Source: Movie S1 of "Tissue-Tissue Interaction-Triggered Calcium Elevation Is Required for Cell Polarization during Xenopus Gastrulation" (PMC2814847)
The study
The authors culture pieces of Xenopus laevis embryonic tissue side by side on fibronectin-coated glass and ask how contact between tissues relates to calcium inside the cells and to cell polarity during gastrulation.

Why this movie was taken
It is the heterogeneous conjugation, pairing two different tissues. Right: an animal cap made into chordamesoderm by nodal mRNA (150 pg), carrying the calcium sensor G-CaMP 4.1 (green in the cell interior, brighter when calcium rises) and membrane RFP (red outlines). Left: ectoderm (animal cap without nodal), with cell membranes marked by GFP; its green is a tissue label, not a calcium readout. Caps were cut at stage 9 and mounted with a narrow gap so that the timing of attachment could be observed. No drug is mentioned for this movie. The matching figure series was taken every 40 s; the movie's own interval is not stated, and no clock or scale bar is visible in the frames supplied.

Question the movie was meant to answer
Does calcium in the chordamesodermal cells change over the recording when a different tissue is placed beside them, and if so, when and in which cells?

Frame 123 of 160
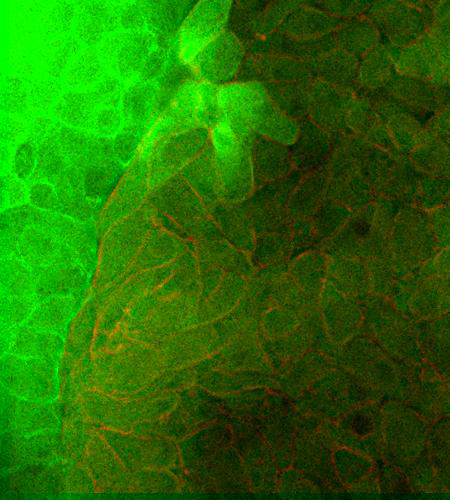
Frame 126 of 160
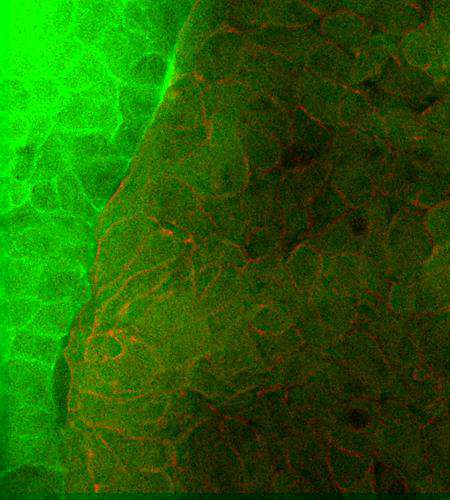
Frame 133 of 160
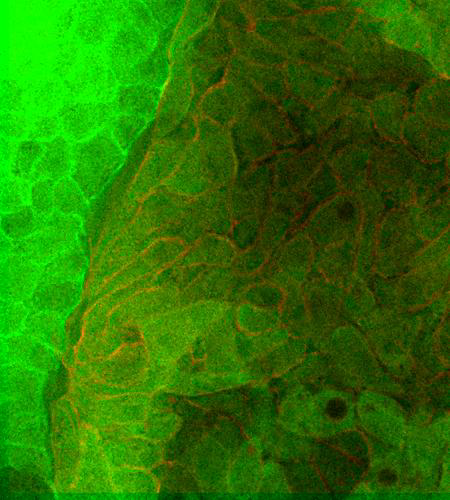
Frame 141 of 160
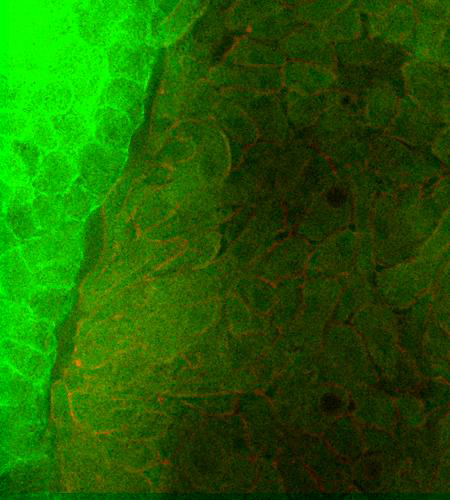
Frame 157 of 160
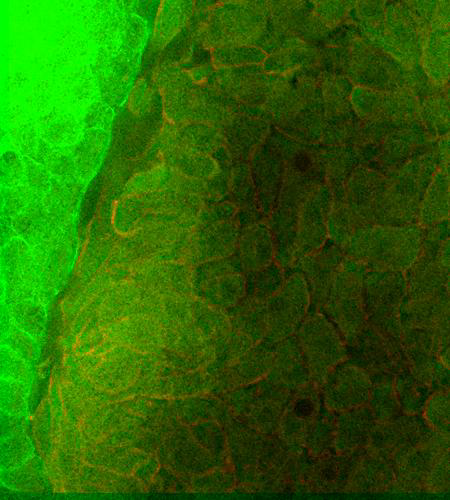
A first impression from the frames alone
The tissue boundary straightens and clefts close just after calcium pulses. A cleft beside the rosette closes and the ectodermal edge becomes a straight GFP-rich line after 123. A weak, brief sharpening accompanies 133-134. After 158 most clefts close and the edge is straight along much of its length through 160. Calcium-triggered actomyosin contraction is established in other cells; here it is inferred. If real, the chordamesodermal pulse mechanically shapes the neighbouring, unlabelled-for-calcium tissue. Only three cases support it, and partial smoothing was already present by 157.

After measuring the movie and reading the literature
Tissue edge sharpens after some calcium waves
In one frog tissue culture the ectoderm's edge became brighter after three of eight calcium flashes in the mesoderm beside it, and clearly straighter after two of them, but what links the flash to the edge was not tested.

The tests that could show cause cannot be run here: there is no second heterotypic movie, no z-stack, no myosin or force marker, no ectodermal calcium signal, and each flash fills one or two frames.

Ectoderm with GFP membranes meets chordamesoderm carrying a calcium sensor. The first reader proposed that after calcium pulses the ectodermal edge straightens and its clefts close. I traced the edge in every frame. Eight flashes reached the strip beside it from frame 60 on. A rim rise beyond all 30 event-free windows followed three of the eight, and straightening followed two.

After the wave at 123 the top rim climbs from -9 to 80 grey levels by 126 and is gone at 127, while the edge there smooths; bands that did not flash show no rise. After the whole-front wave at 158 the whole rim doubles, roughness falls from 1.7 to 0.9 and the edge's retreat stops, though only two frames follow. After 133 the rim rises beside the flash but not in it, without significant straightening.

Tested together over all eight flashes, the rim rise is larger than at random times (P=0.011; 0.034 with a smoothed edge), driven mainly by 123 and 158. Straightening is significant over the whole edge but not in the flashing bands, and cleft closure is not significant. Against the claim, five flashes had no clear effect, including the largest local one at 68; at 82 the edge became rougher; near the rosette clefts opened after 123; single bands brighten at 111 and 142-148 without a flash; and a band-level shift test was null.

In homotypic movie S2, neither of two boundary flashes was followed by a rim rise, but this control is weak.

The paper's sections show chordamesoderm tucked under ectoderm. I favour a brief contraction or push of that wedge setting the margin upright (about 40%). Ectoderm may instead contract by itself: after lysate, Xenopus ectoderm contracts within 10-20 s for 30-90 s, and ATP acts through P2Y2. A cell tongue leaving and returning over the top margin could also explain part of 123. Whole-field defocus is unlikely.

The paper treats force as the cause of calcium and does not describe the edge after a flash. ATP-driven ectodermal contraction is known; what remains new is a margin change after spontaneous waves in a neighbouring tissue, in one explant. Fast z-stacks with calcium and myosin reporters in the ectoderm, and P2Y2 blocked only there, would decide.

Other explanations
1. Ectoderm contracts by itself in answer to nucleotide released with the wave (about 27%). FOR: Xenopus ectoderm contracts 10-20 s after lysate, for 30-90 s, and ATP acts through P2Y2; the rim lasts 2-4 frames (about 1.5-2.5 min if the interval is 40 s); at 133 the rise lies beside the flash. AGAINST: ectodermal cells move little (0 to -3 px); nucleotide not measured.
2. Local height change, or a chordamesodermal cell leaving the view of the margin, with no force on ectoderm (about 18%). FOR: a cell tongue overlaps the top margin before 123, is absent at 125-126 and returns from 127-128, as the rim rises and falls. AGAINST: smoothing outlasts it at 123; no such tongue explains 134 or 159.
3. One mechanical event (tension, crawling) causes both flash and edge change, as the authors' force-to-calcium model would allow (about 7%). The frame step cannot order events. AGAINST: rim and roughness mostly flat beforehand.
4. Chance or ongoing remodelling (about 8% overall; about 25% for 133 alone). FOR: 5 of 8 without response, band rises without flashes, partial smoothing by 157. AGAINST: joint P=0.011 and 0.034.

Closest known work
PMC12516192 (opened in passages), nearest: lysate and extracellular ATP/UTP cause transient actomyosin contraction of Xenopus ectoderm through P2Y2, beginning in 10-20 s and lasting 30-90 s; it cites ATP-triggered calcium influx in ectoderm and the source paper. Same: species, tissue, time scale. Differs: nucleotide is added, no tissue boundary, no spontaneous waves. Left as new: an ectodermal margin that changes after spontaneous waves in a neighbouring tissue, seen in 3 of 8 flashes in one explant.
PMC2814847 (source, opened): same movie, edge response not described.
PMC5537356, PMC4172438 (abstracts only): Xenopus ectoderm-mesoderm boundaries kept by ephrin/Eph repulsion and tension, no calcium waves. PMC6739871 (abstract only): hindbrain border sharpened by EphA4 and actomyosin, no calcium.

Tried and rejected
First dark-area cleft measure missed the visible clefts at 155-157 and was replaced by a relative-deficit measure that finds them. Single-band circular-shift test null for rim and roughness; event-level joint test positive for rim. Cleft closure as a general response: not significant. Rosette cleft closing after 123: rejected, clefts there opened. Overall chordamesodermal shortening: not found, block correlations often 0.3-0.5. Whole-field focus change: not supported. S2 edge trace wandered.

